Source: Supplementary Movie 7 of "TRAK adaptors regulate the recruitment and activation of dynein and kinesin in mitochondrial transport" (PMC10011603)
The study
The authors use purified proteins, without cells, to rebuild parts of the machinery that carries mitochondria along microtubules, and test how adaptor proteins, calcium and the mitochondrial docking protein syntaphilin (SNPH) relate to the motors kinesin-1 and dynein.

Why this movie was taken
It is a microtubule gliding assay. Full-length human kinesin-1 heavy chain tagged with GFP (added at 2.5 nM) is fixed to the glass by its tail through an anti-GFP antibody; microtubules lie on top, and ATP is supplied in the imaging buffer. Human SNPH lacking its membrane anchor and tagged with GFP is either left out or added to the same surface before the microtubules. The white filaments are Cy5-labelled microtubules, seen by TIRF fluorescence; the motors and SNPH are not shown, and microtubule ends are not marked for polarity. Top panel: 0 nM SNPH. Bottom panel: 500 nM SNPH. Frames are 150 ms apart, with a printed clock from 0.0 to 74.8 s. Scale bar 5 µm.

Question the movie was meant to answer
Does SNPH on the surface affect how microtubules move over kinesin, and if so, how?

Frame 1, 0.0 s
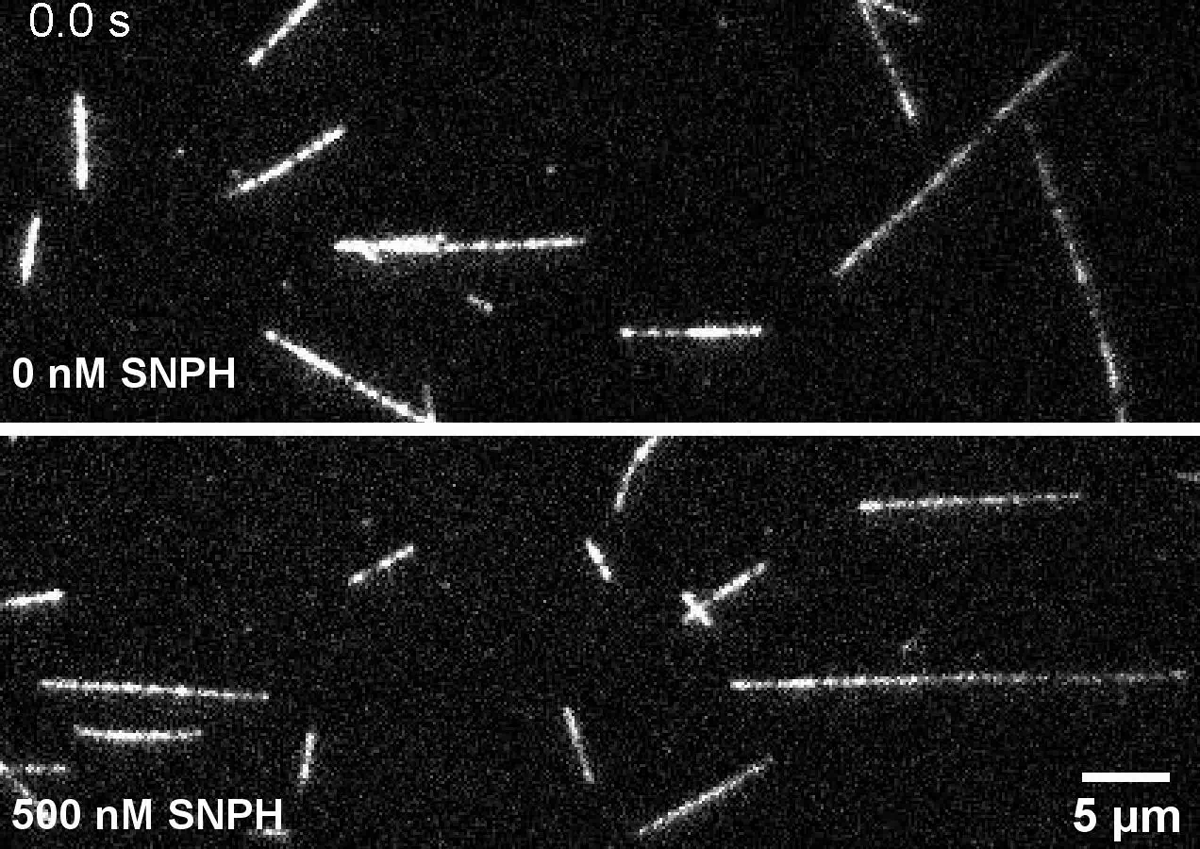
Kinesin-1 dimers are held to the glass by their tails, leaving their motor heads free to bind microtubules and hydrolyse ATP. A free kinesin walks toward a microtubule's plus end; an anchored one instead drives the filament across the surface with its minus end leading. Each microtubule's motion therefore reports the combined output of the motors beneath it.

SNPH helps hold axonal mitochondria stationary. In the lower chamber it shares the surface with kinesin, and it could act as a tether that drags on microtubules, inhibit the motors directly, or do little. Both proteins carry GFP, so SNPH might also compete for anti-GFP sites and lower motor density, though that would be expected to weaken filament capture more than to slow gliding.

Both surfaces have already captured microtubules, from a few micrometres to roughly 25 µm long, and hold them within the shallow TIRF field. Most lie nearly straight, as stiff polymers should, and the brighter stretches without SNPH probably mark overlapping or bundled filaments. SNPH clearly does not prevent landing, but kinesin, SNPH or both could be holding the filaments in the lower chamber. One frame cannot show whether any filament is gliding, or in which direction; displacement over the coming seconds will decide that.

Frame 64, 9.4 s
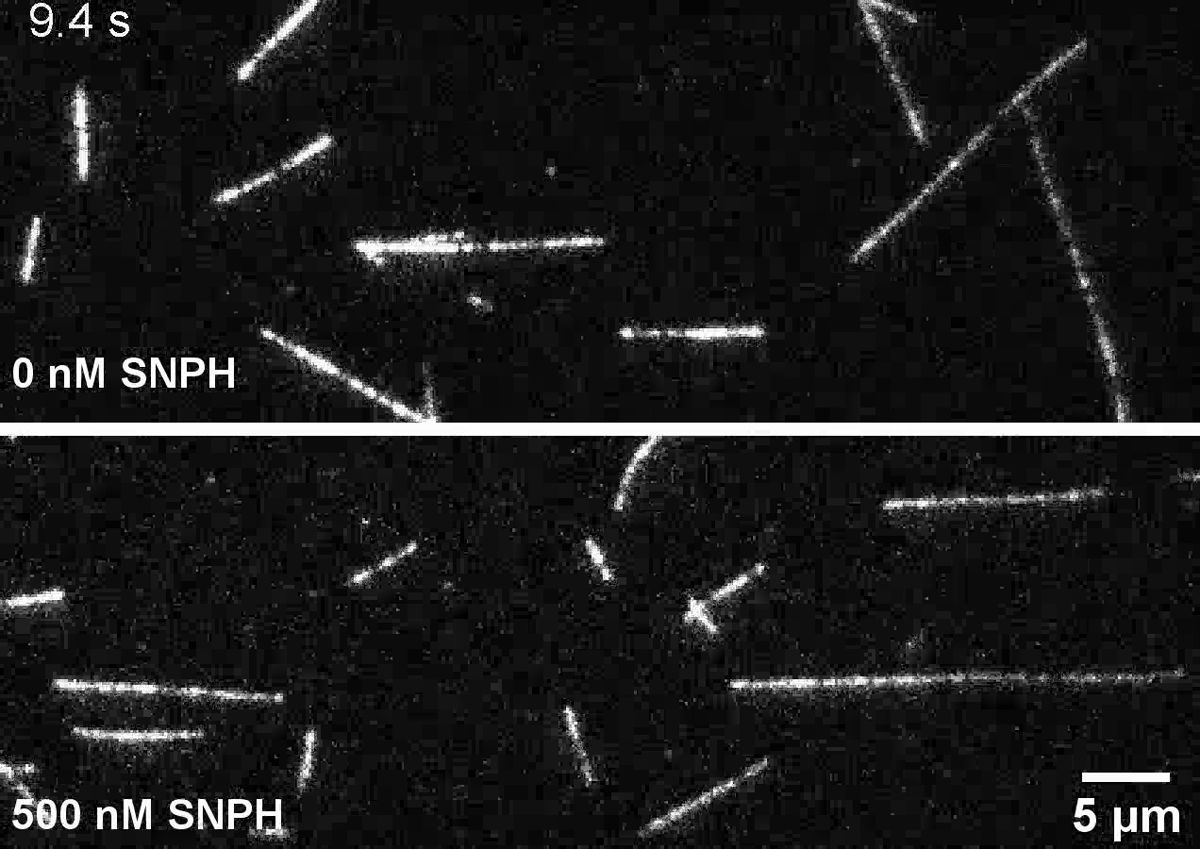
Kinesin is now visibly driving gliding on both surfaces. Both ends of each moving microtubule shift together along its axis, so filaments are being transported, not growing or shrinking. Their leading ends should be minus ends, and their different headings reflect how each landed.

Without SNPH, most filaments move: several advance steadily by about 1 µm, near 0.1 µm/s, while a few barely shift. That is slow for kinesin-1, which in many assays approaches 0.5 µm/s or more; autoinhibition of the full-length motor, drag from inactive heads or buffer conditions could contribute.

With SNPH, most filaments, including the longest, stay almost in place, but four glide. Two move throughout, at 0.13–0.18 µm/s, one of them heading out of the field. A long one advances about 0.6 µm and then stops near 6 s, and a short one lying across a neighbour starts only near 7 s. SNPH therefore has not shut down every motor, and filaments there already switch between moving and held. Stationary filaments keep their orientation, as expected if pinned at several points. This fits SNPH tethers locally outweighing kinesin's pull, though patchy motor inhibition, or fewer active motors, remains possible, and the sample is small.

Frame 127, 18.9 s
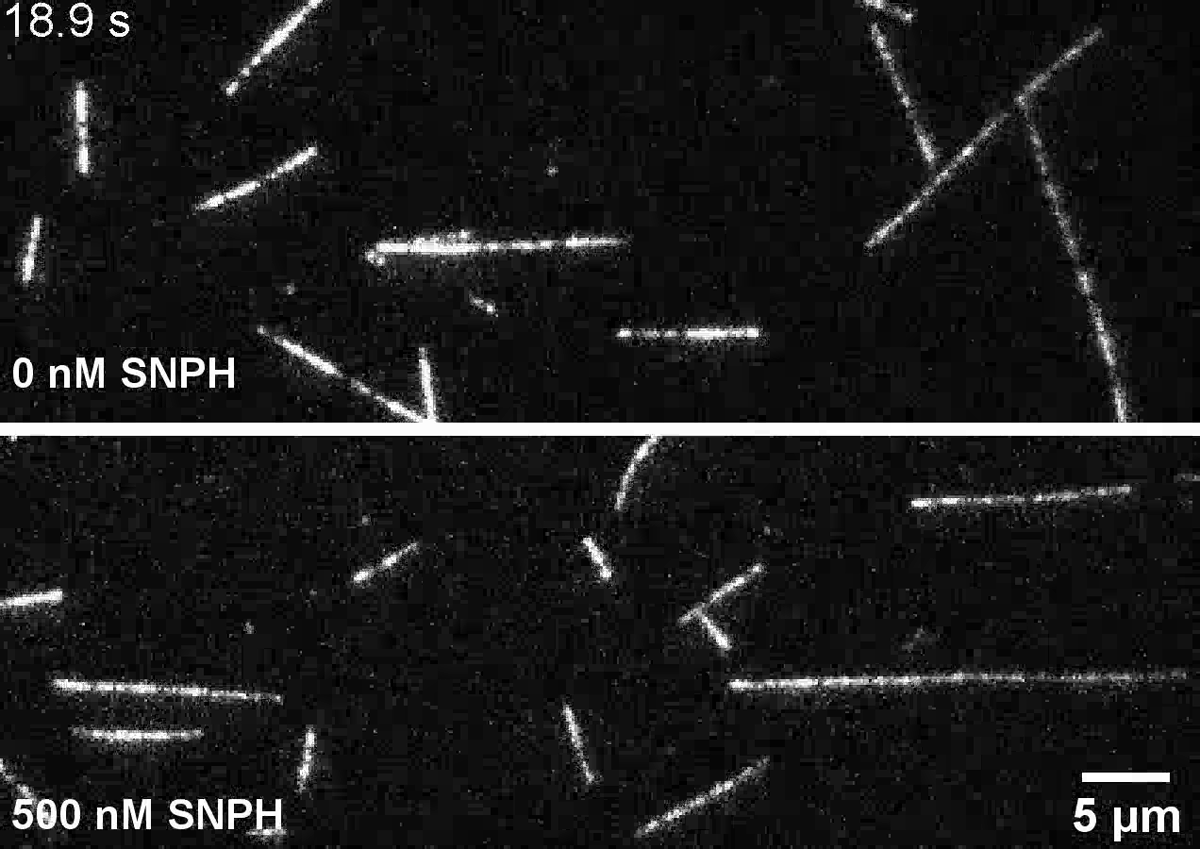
Kinesin keeps transporting most of the SNPH-free filaments, while the SNPH surface remains split into a few gliders and many nearly immobile microtubules. Without SNPH, five or six filaments advance about 0.9–1.5 µm in 9.5 s, near 0.1–0.15 µm/s. The long filament of the overlapping pair advances steadily at about 0.13 µm/s although its short partner stays put, so the overlap does not noticeably brake it. Near the SNPH label-free border, a blurred microtubule tip sharpens and then advances, probably because a tip fluctuating above the surface was caught by motors farther ahead.

With SNPH, one long filament covers about 1.5 µm (0.16 µm/s), and a short one slides just over 1 µm out from beneath or over a neighbour that barely moves. A third, at the edge, glides out of the field by about 16 s at up to 0.25 µm/s, its rear end retreating smoothly, so it left under motor power rather than detaching. These gliders are no slower than the controls, which argues against uniform slowing of every motor. In contrast, the long filament that stopped near 6 s does not move at all. Local tethering or patchy motor inhibition fits better. Some SNPH-free filaments also stall, however, so not every stationary filament can be credited to SNPH.

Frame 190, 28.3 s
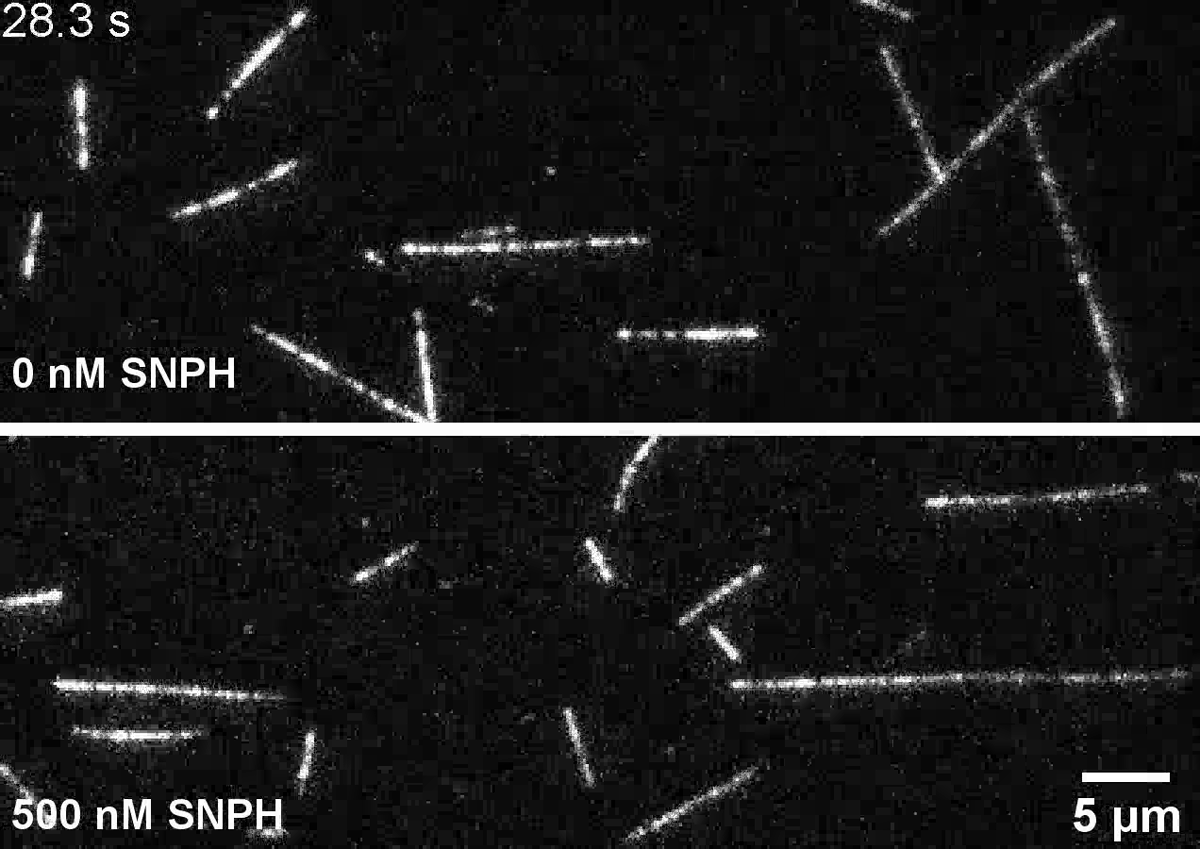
Kinesin keeps most SNPH-free filaments gliding, while the SNPH surface now shows a moving microtubule being caught. That long filament advances about 0.9 µm at near 0.2 µm/s until roughly 23 s, then nearly stops. Both ends halt together and it stays straight and bound, which fits newly formed SNPH attachments outweighing the motors' pull, although a stretch of inactive kinesin could do the same.

Two other SNPH-surface filaments move at only about 0.08–0.1 µm/s, one drawing clear of its neighbour; the rest barely shift.

Without SNPH, several filaments cover 0.9–2.5 µm. The bundled long filament slides off a short, stationary piece, while its dimmer short partner, still until about 21 s, starts and reaches about 0.4 µm/s, so each is driven largely independently. Another filament, gliding at nearly 0.2 µm/s, drops to about 0.03 µm/s near 24–25 s, just as its leading end meets a crossing microtubule. The crossed filament may be blocking its front or holding it away from the motors, although the timing could be chance. A control filament can therefore be arrested without SNPH, and a few others remain stuck, so some pinning is not due to SNPH.

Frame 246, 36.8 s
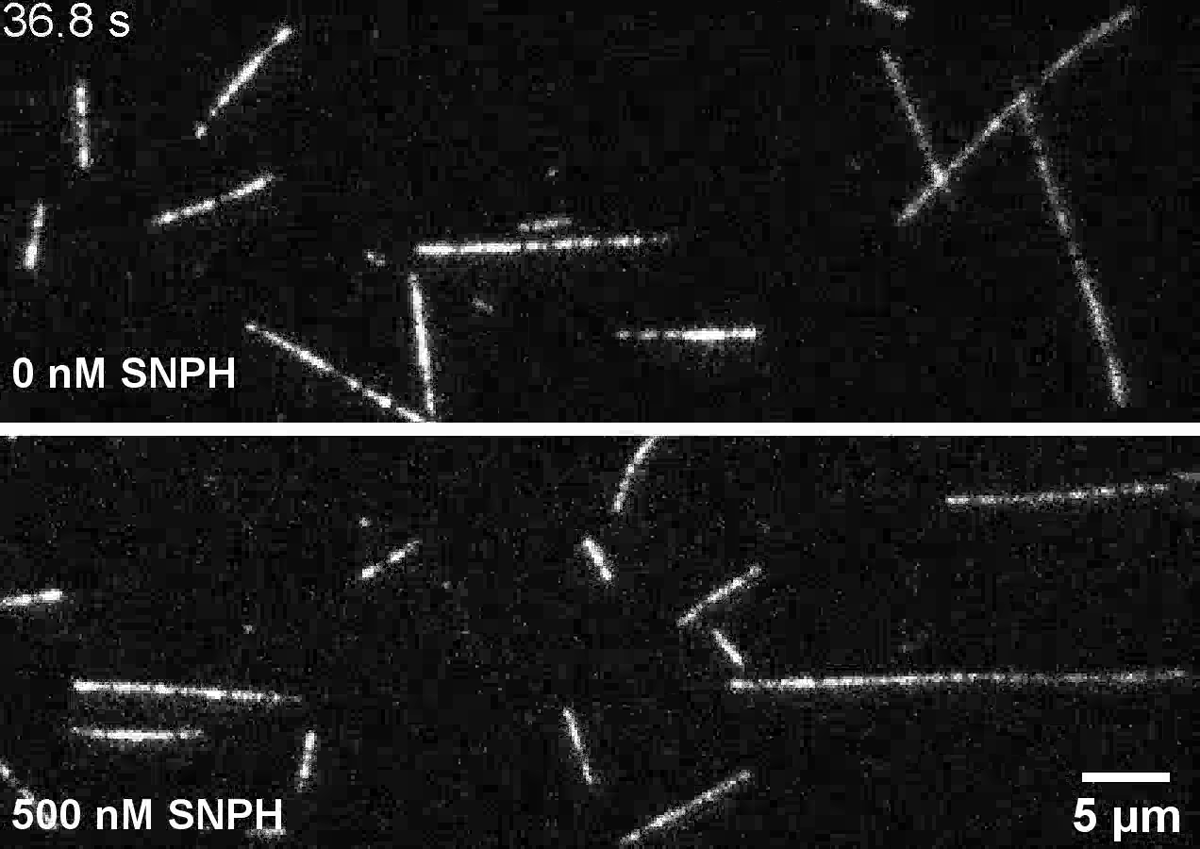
Kinesin has restarted two stalled long microtubules on the SNPH surface, so their arrest was reversible. One was caught near 23 s and starts again near 30 s; the other, farther away, had been held since about 6 s and starts at nearly the same time. Both ends of each advance together, covering about 1.0–1.2 µm at up to 0.17–0.19 µm/s. The motors beneath them were therefore still able to work, which fits SNPH tethers that detach and rebind better than permanent blockage, although reversible motor inhibition would look the same. The shared timing is probably chance, since a short glider on the same surface stops near 30 s. Two others creep at about 0.05 µm/s, and most stay pinned.

Without SNPH, many filaments cover 0.8–2.3 µm (0.1–0.27 µm/s), one passing over two crossing neighbours, one of which stays nearly stalled there. The dim short microtubule beside the bundled one moves about 3 µm, near 0.36 µm/s, slowing at the end, while its long companion manages about 0.12 µm/s. Since both share the same buffer, buffer conditions alone cannot explain the slow control gliding; local drag or inactive heads probably contribute.

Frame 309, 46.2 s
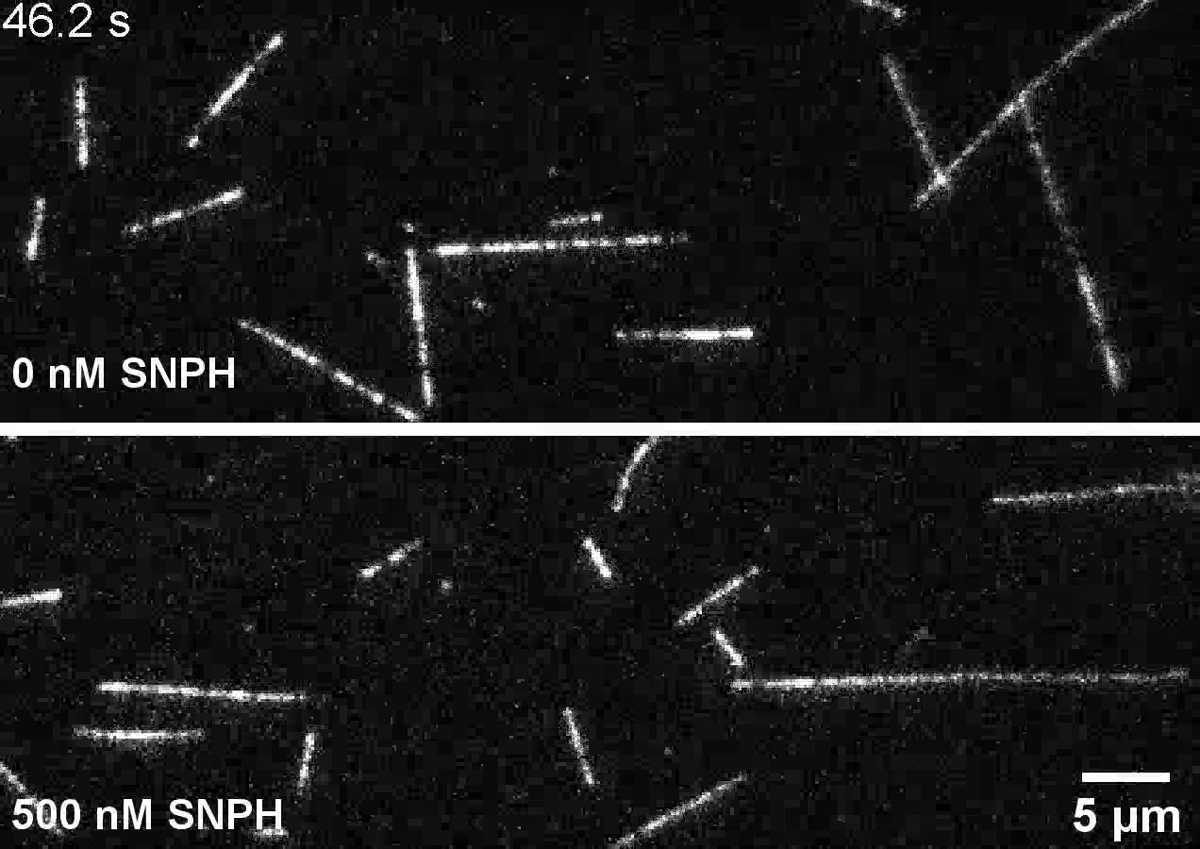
Kinesin still drives two long microtubules on the SNPH surface while their neighbours remain pinned. One covers about 2.4 µm (near 0.26 µm/s), with a dip near 43 s. The other covers about 1.5 µm, speeding up after about 40 s. The quickest SNPH-free filament, crossing the path the bundled one has vacated, covers about 2.7 µm (0.29 µm/s), so the fastest filaments on the two surfaces are nearly matched. SNPH therefore does not set a low speed limit on all motors; patchy tethers or local motor inhibition fit better. One SNPH-surface filament creeps at about 0.05 µm/s and stops near 44 s. The longest has hardly moved, and a curved filament keeps its bend, as expected if held at several points.

Without SNPH, movement is more widespread but uneven: other microtubules cover 0.3–1.8 µm, and a few barely shift. The dim short filament slows to about 0.18 µm/s, so its earlier burst was temporary, perhaps reflecting changing local drag. From about 43 s a faint spot shows ahead of the fastest, crossing microtubule and advances with it, probably its sparsely labelled leading tip rather than new growth.

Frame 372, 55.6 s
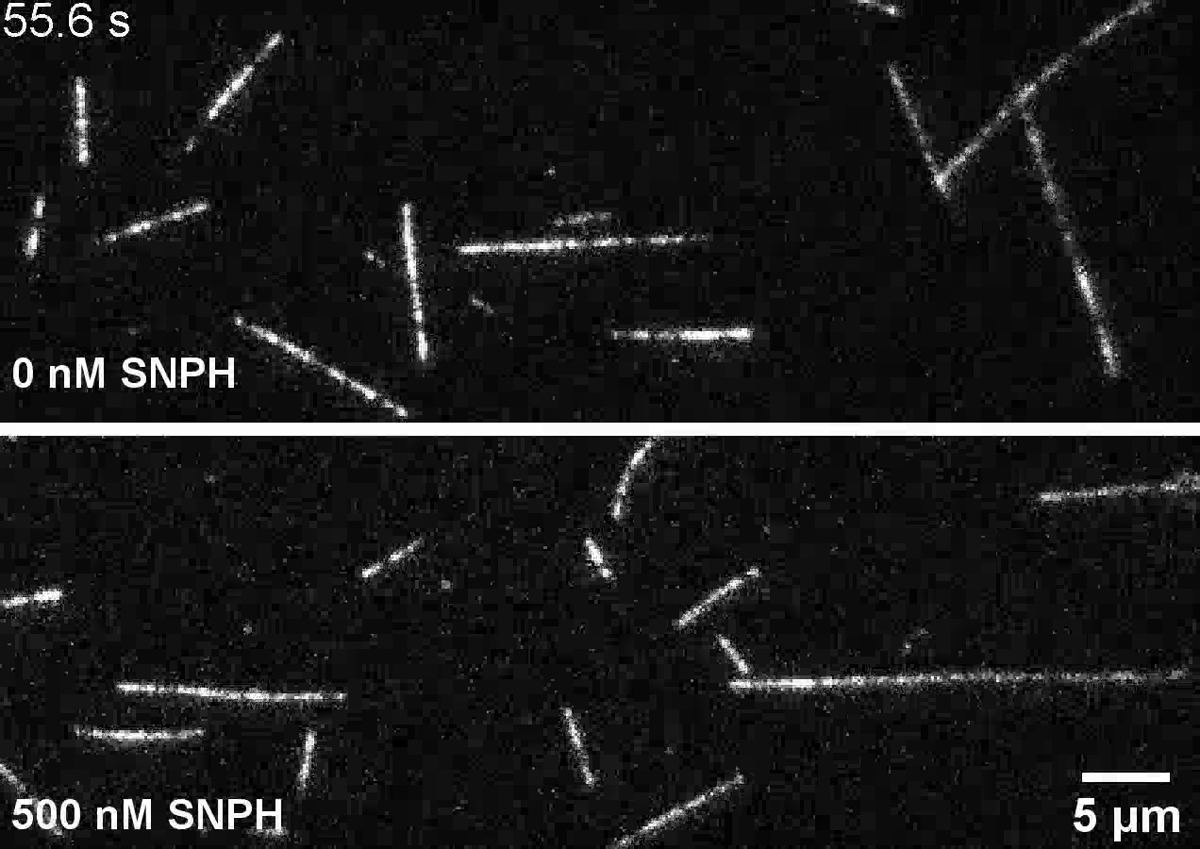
Kinesin now drives microtubules on both surfaces at similar top speeds, so SNPH still mainly changes how many filaments move. With SNPH, the long microtubule extending out of the field glides at about 0.3 µm/s, covers about 2.5 µm and then nearly stops near 55 s. The other long glider covers only about 1 µm. Its faint leading tip brightens suddenly near 50 s, restoring the length it had at the start, probably because a tip fluctuating above the surface settled onto it, not because it grew. The short filament that stopped near 30 s moves again from about 53 s, and the curved one begins to creep, by about 0.4 µm. Most others stay pinned. This favours local SNPH tethers or patchy motor inhibition that come and go.

Without SNPH, the fastest filament covers about 2.4 µm (0.26 µm/s), slowing after 52 s, another about 1.7 µm, and the long bundled one about 1.3 µm. The dim short filament stops near 48–49 s, and several others barely move, so controls pause too. The faint spot keeps its place 1–2 µm ahead of the crossing microtubule's bright body as the filament advances, which supports a dim leading tip on the same filament.

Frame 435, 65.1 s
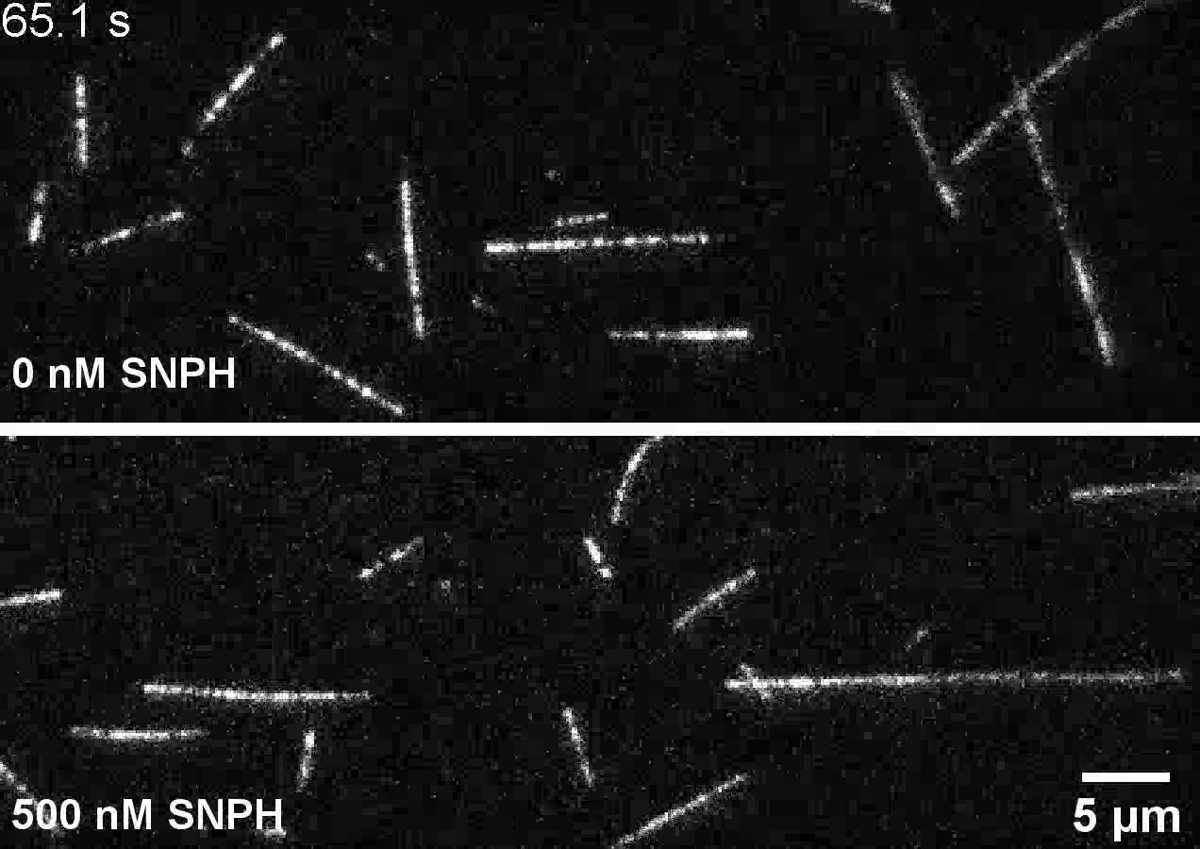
Kinesin again restarts a stalled microtubule on the SNPH surface, another sign that arrest there is reversible. The long filament leaving the field nearly stops until about 60 s, then covers about 1.6 µm at roughly 0.34 µm/s, faster than any SNPH-free filament in this interval. The other long glider also speeds up after 60 s, from about 0.09 to 0.2 µm/s. Both changes fit SNPH tethers letting go, though relief of local motor inhibition could look the same.

A short SNPH-surface filament, which began moving again just before this interval, covers about 2 µm and slides across the longest, nearly immobile microtubule. Active motors must therefore lie close to a pinned filament, which makes regional motor loss a weaker explanation than tethering. Most others remain pinned.

Without SNPH, about half a dozen filaments cover 0.6–1.4 µm, while several, including the dim short one, stay stalled. The filament held at a crossing shows its leading end beyond it as the crossing microtubule's rear passes near 58–60 s, but speeds up only to about 0.08 µm/s, so the crossing was probably not its only brake. Pausing is thus not unique to SNPH, only more common with it.

